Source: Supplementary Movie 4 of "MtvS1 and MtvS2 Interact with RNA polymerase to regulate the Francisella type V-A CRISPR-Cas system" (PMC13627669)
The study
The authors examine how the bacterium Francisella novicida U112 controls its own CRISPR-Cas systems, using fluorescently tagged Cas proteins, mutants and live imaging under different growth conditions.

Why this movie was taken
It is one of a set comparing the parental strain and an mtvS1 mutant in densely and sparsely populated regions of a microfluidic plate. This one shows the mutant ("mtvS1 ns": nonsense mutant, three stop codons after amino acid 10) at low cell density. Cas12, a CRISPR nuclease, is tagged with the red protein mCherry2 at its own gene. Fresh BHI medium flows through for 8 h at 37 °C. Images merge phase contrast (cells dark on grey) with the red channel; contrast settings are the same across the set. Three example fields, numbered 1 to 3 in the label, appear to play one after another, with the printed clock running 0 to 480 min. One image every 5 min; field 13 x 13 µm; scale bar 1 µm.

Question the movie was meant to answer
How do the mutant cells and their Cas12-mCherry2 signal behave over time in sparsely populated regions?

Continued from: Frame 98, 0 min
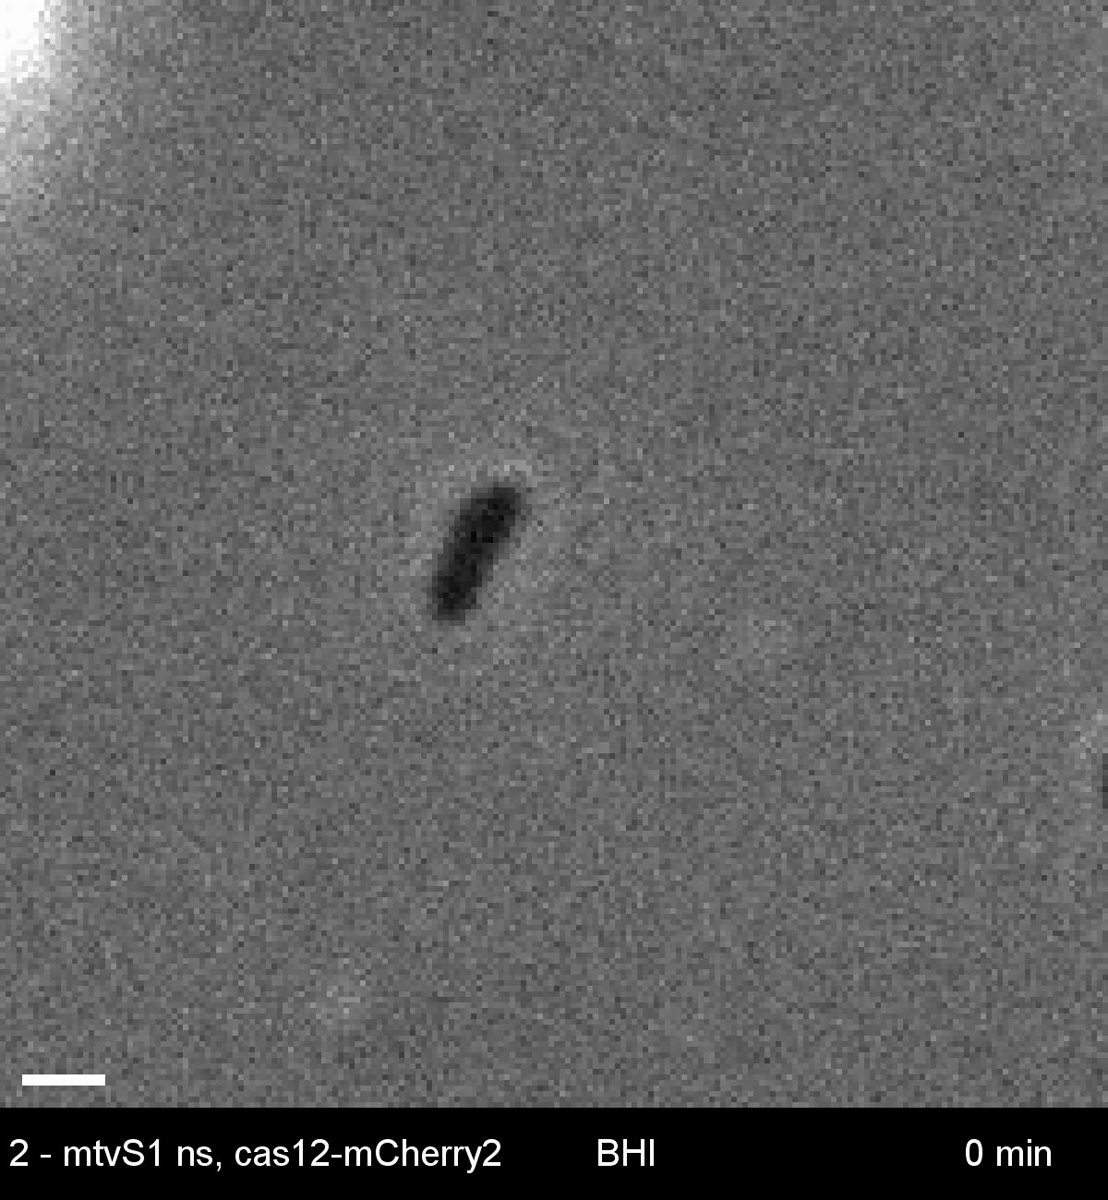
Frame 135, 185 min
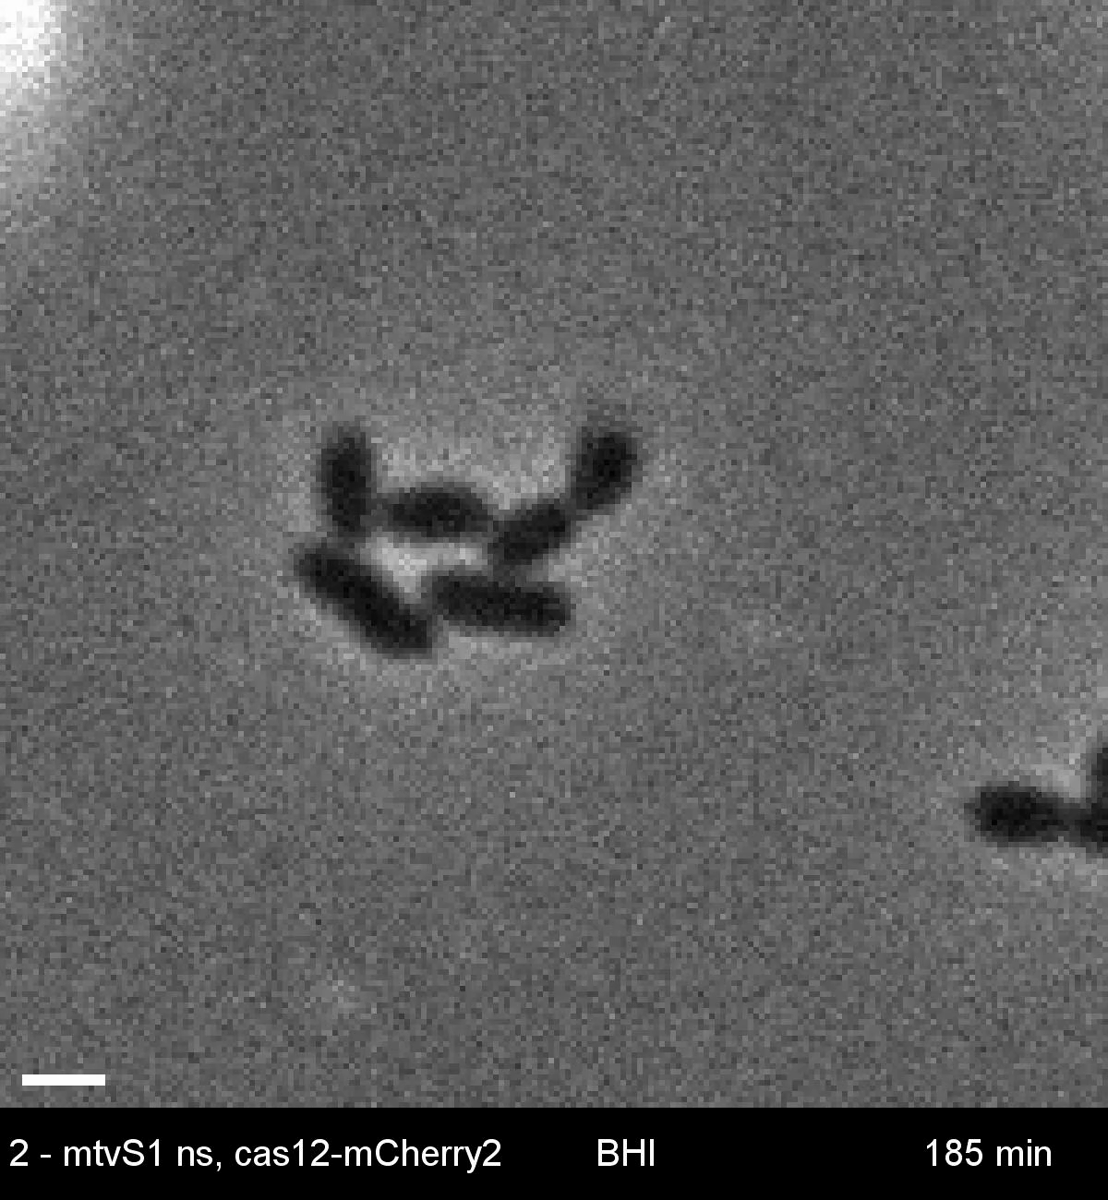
The second mutant founder is multiplying on its own schedule, going from one cell to six by 185 min with no visible Cas12-mCherry2. It elongates by 30 min and is a clearly pinched pair by 60 min, sooner than the first founder, supporting my guess that it began well into its cycle.

The sisters start unequal, and the longer one divides by 125 min, the shorter by 155 min. Both daughters of the longer sister have split by 185 min, while the other two rods are still elongating at about 1.8 to 1.9 µm. A size-dependent division trigger would explain this order, though two sisters cannot prove it. Summed cell length rises about fivefold, a doubling time near 80 min, as in the first field.

Sisters pivot at their poles, folding the chain into a loop. The edge object is indeed a cell, now growing into a neighbouring cluster. mCherry2 remains at background, so low Cas12 repeats in an independent mutant lineage.

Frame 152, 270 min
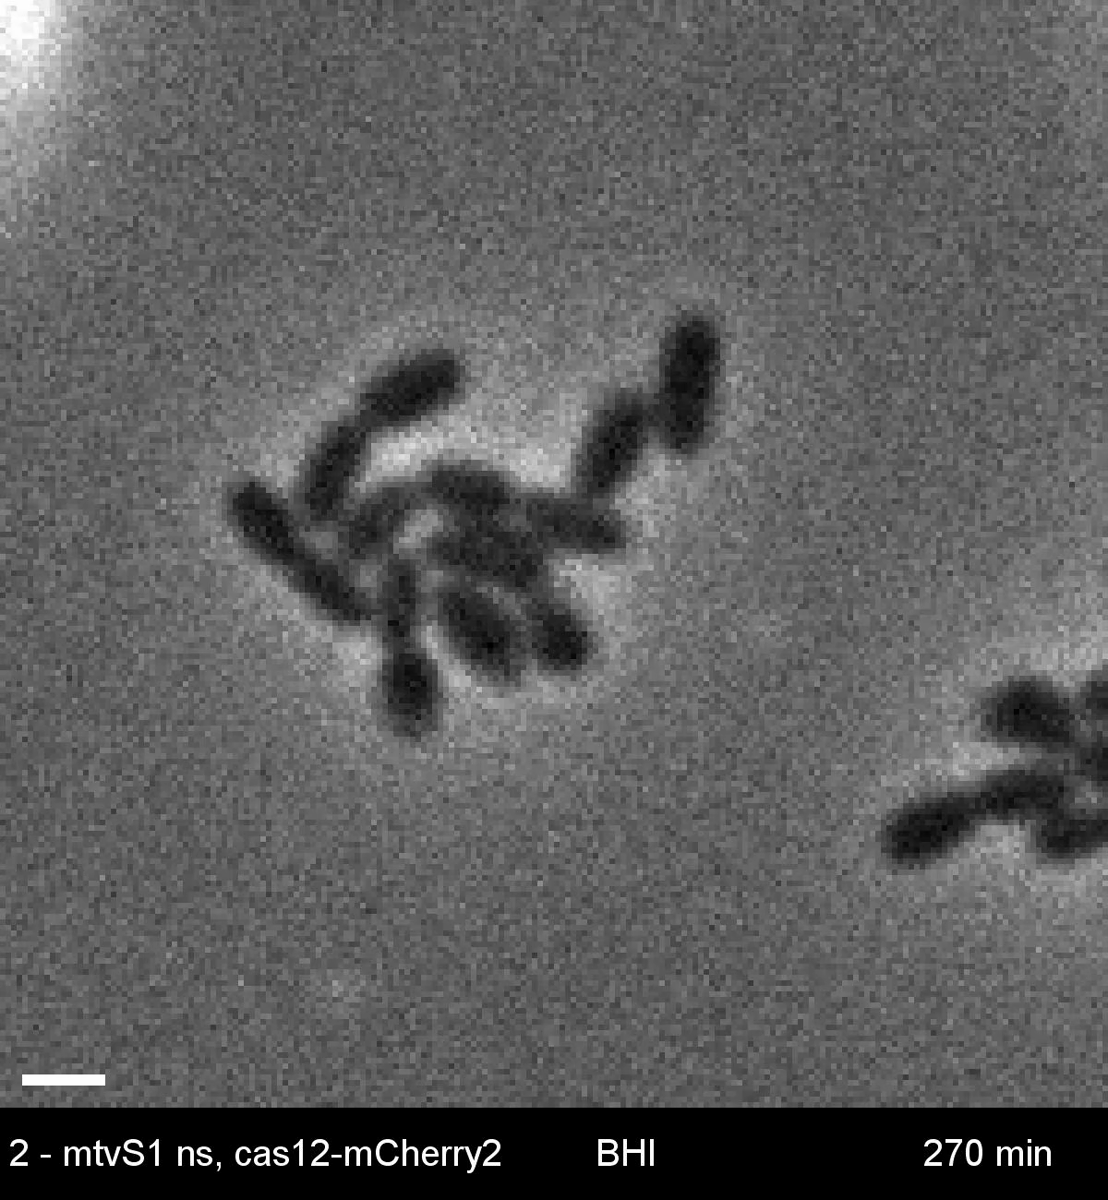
The second mutant colony completes a full round of division, going from six cells to about fourteen in 85 minutes, again without visible Cas12-mCherry2. The two longest rods split first, by 215 min; the right-arm rods follow by 240 min, the arched rod by 255 min and the upper-left rod by 270 min, after bending to over 2 µm. This order again fits a size-dependent trigger, but the first two had also simply gone longest since their last division. Their line keeps its lead: both daughters of the lower-left rod are pinching again about 50 min after separating, having reached about 2 µm.

The outer right-arm cell has a blurred far end from 200 to 225 min, then yields a sharp daughter by 240 min, so it was probably tilted off the surface and settled as it divided. Growth and pivoting shrink the loop as interior rods come side by side, yet mCherry2 stays at background there and in the expanding neighbouring cluster. Closer packing has not visibly raised Cas12 in this mutant.

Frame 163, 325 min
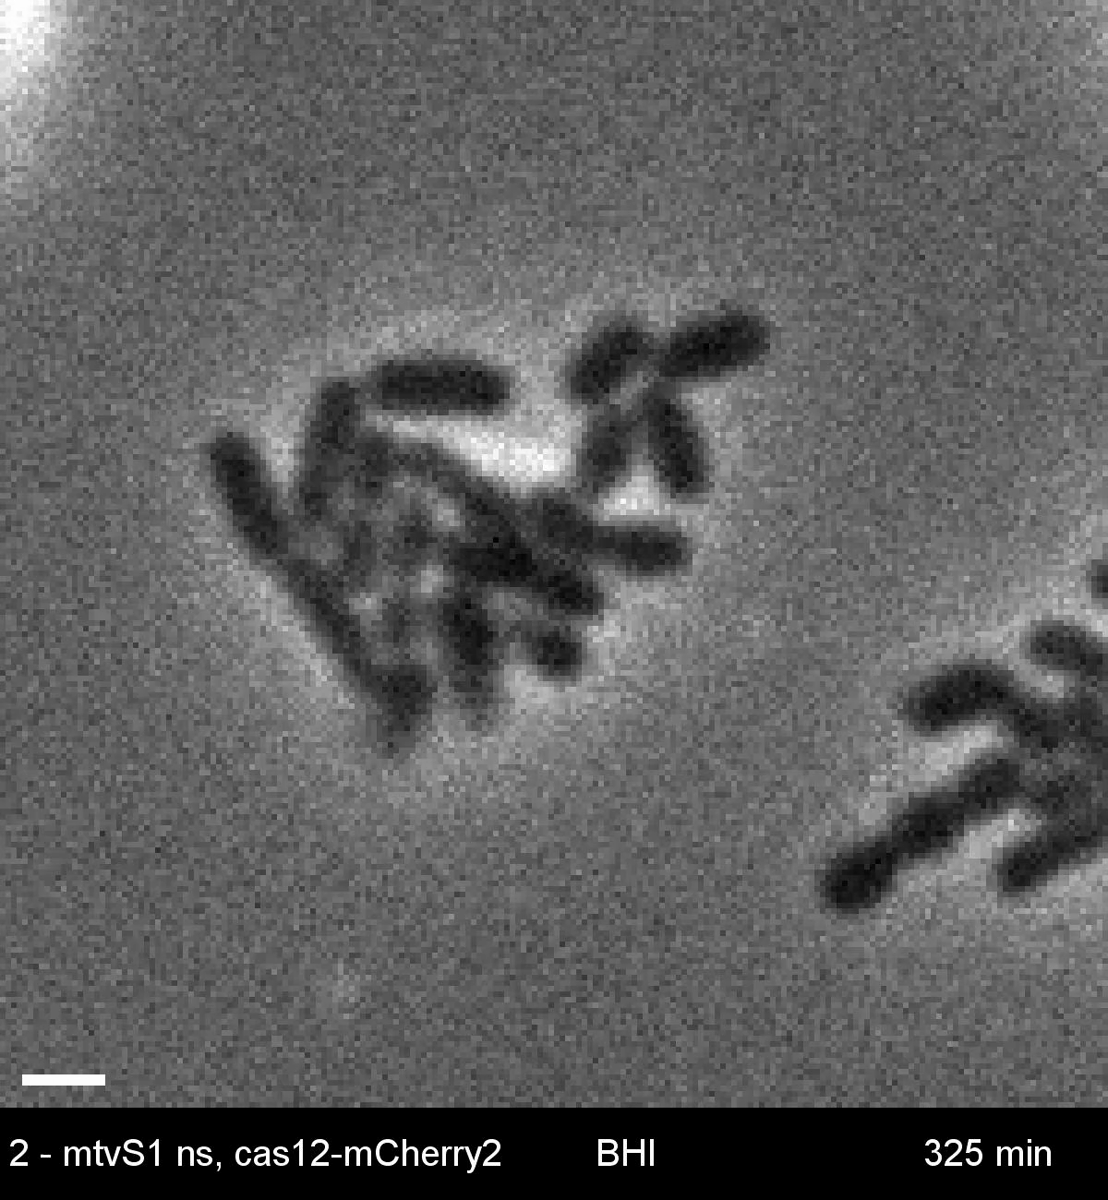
The second mutant colony continues to grow and divide, going from about fourteen cells to roughly twenty, and it now folds inward and probably begins to layer. The right arm gives the clearest timing: its outer rod is a distinct pair by 290 to 295 min, and the inner rod pinches by 305 and separates by 315. That is roughly 50 to 75 min after their previous split, within the spread already seen. The four daughters hinge into a cross, while the rod at the arm's base also divides by 325 min. On the opposite flank, cells mainly elongate to 1.6 to 2 µm without clearly separating.

Interior rods press together and lose sharp outlines around a dark core, as expected if growth forces cells to overlap or tilt. The basal cell's blurred end supports tilting, though crowded phase halos also soften edges, so the count is approximate.

Neighbouring cells also grow and edge closer. Cas12-mCherry2 still stays at background, even in the core.

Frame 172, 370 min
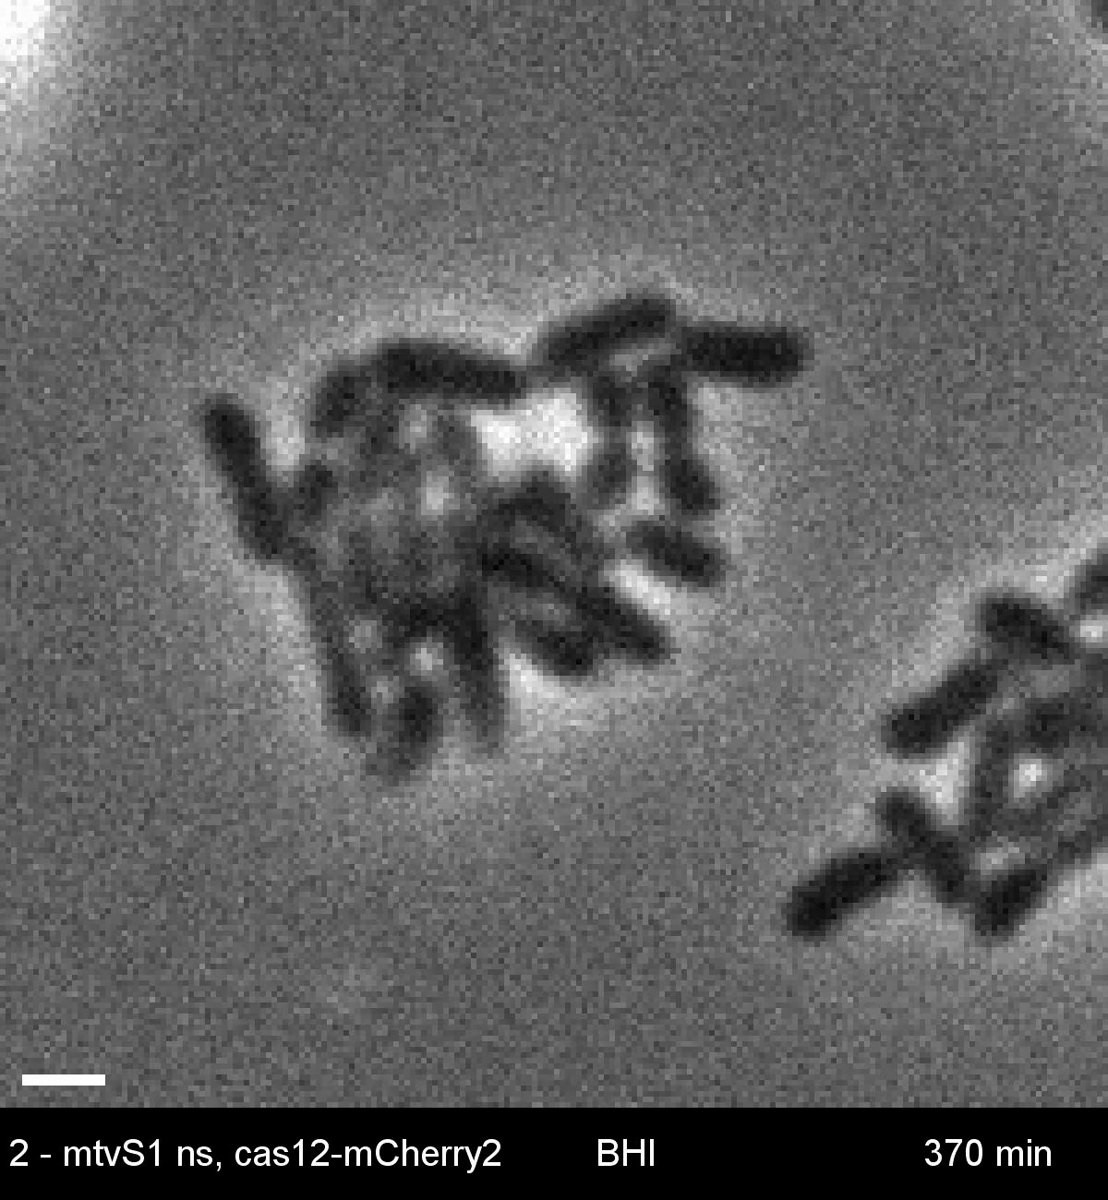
The second mutant colony keeps growing at its earlier pace, reaching roughly the mid to high twenties, though overlap makes the count uncertain. In the right arm, the four daughters lengthen by about a third to a half, consistent with a doubling time near 80 min. The lower two pinch by 365 to 370 min, about an hour after their previous division, while the upper two, one of similar length, show no clear constriction. Length alone therefore does not predict division well here, which weakens my simple size-trigger reading. The upright rod at the upper left also splits, by about 355 min.

The top rod elongates until it meets the right arm, closing a ring. In the neighbouring cluster, a dividing chain buckles at its new poles, probably because growth pushes against anchored cells.

Interior outlines stay faint and overlapping, supporting tilting or layering. Cas12-mCherry2 remains at background even there, so continued local crowding still does not visibly raise Cas12 in this mutant.

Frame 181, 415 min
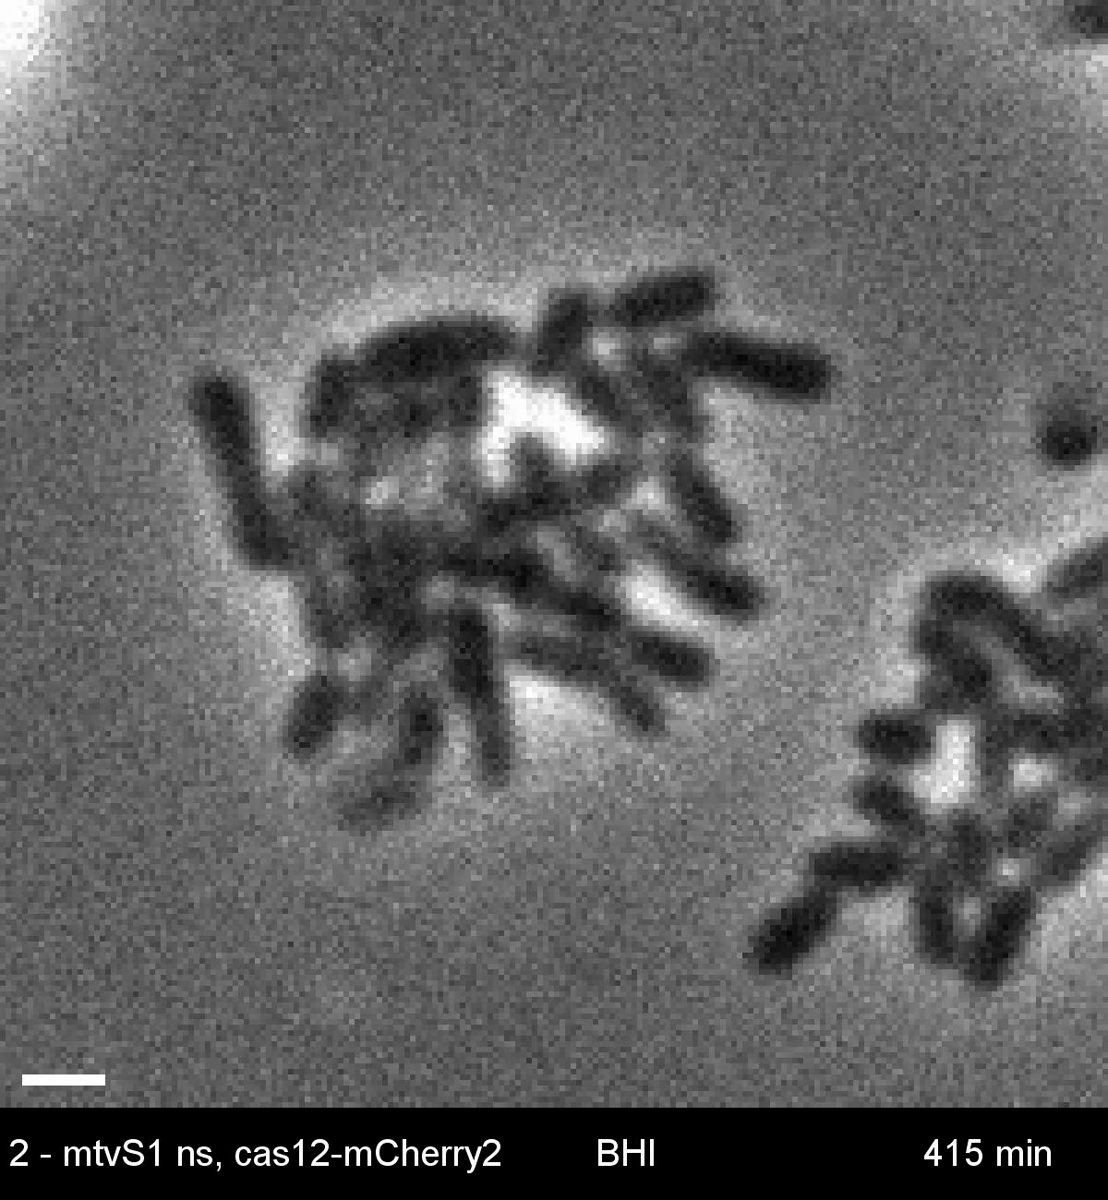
The second mutant colony is still growing and dividing, though overlap makes my count of about thirty-five cells approximate. Its footprint now expands by only about a sixth in 45 min, half the gain of the interval before. Cells tilting or stacking could hide some growth, but slower elongation is also likely. In the right arm, the two daughter rods that lagged at 370 min now part ways: one pinches by 385 min and is split by 395 min, its halves hinging apart, while the other lengthens to about 1.7 to 1.9 µm without a clear constriction. The outer left rod likewise exceeds 2 µm undivided, yet the rod below it splits by about 395 min. Division timing therefore varies widely between related cells, further weakening a fixed-length trigger.

Neighbouring-cluster rods divide around 385 to 395 min, folding more gaps into their chains. A blurred cell emerges at the colony's lower right and gradually sharpens, probably a tilted rod settling flat. A compact newcomer appears above that cluster by 395 min and stays; flow delivery or local shedding could explain it.

Cas12-mCherry2 remains at background in crowded, peripheral and newly arrived cells, so continued growth brings no visible accumulation.

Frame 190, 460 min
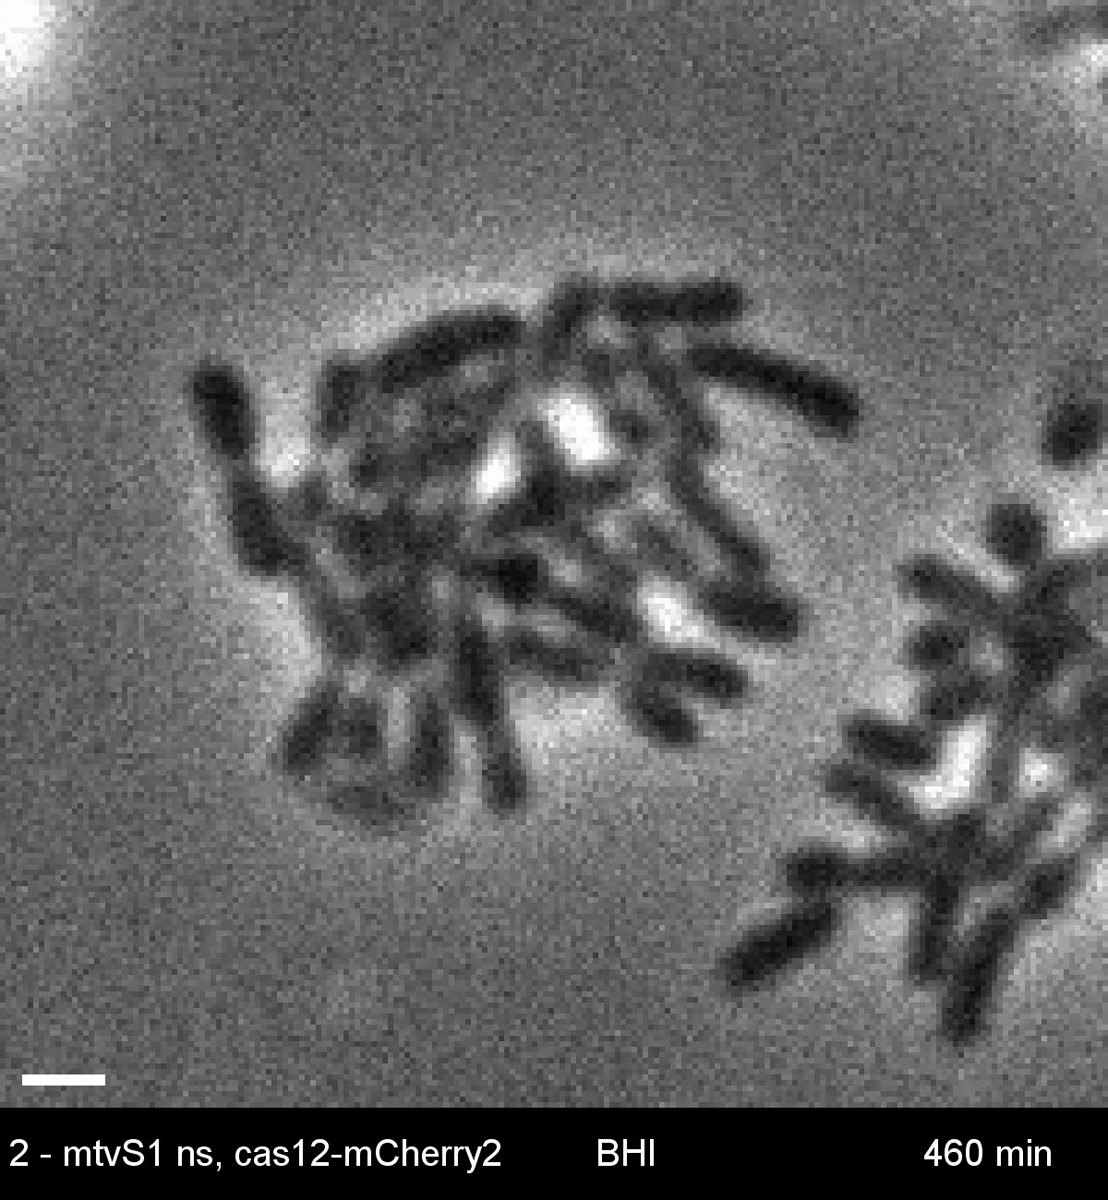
The second mutant colony keeps growing, but more slowly: its footprint gains only about an eighth in 45 min, and overlap prevents a reliable count. Cells differ. The outer left rod, overdue at more than 2 µm, finally pinches and bends at mid-cell by 445 to 455 min. The lagging right-arm rod reaches about 2.2 µm without clear separation, gaining only about a fifth. Below it, a rod grows from about 1.25 to 1.85 µm until its free pole meets a lower sibling, mostly in the first 20 min, so this cell keeps something like the earlier pace and then slows too.

An interior cell bridges the central gap, dividing it in two by about 445 min, while a nearby rod contracts to a compact dark profile, probably because it tilts upright or overlaps another. The neighbouring cluster's arched chain abruptly opens between 435 and 445 min, perhaps as a pole contact gives way. A round cell appears there by 450 to 455 min; it could be a tilted sibling or a flow-borne arrival. Cas12-mCherry2 still stays at background throughout, even though slower growth should now dilute it less.

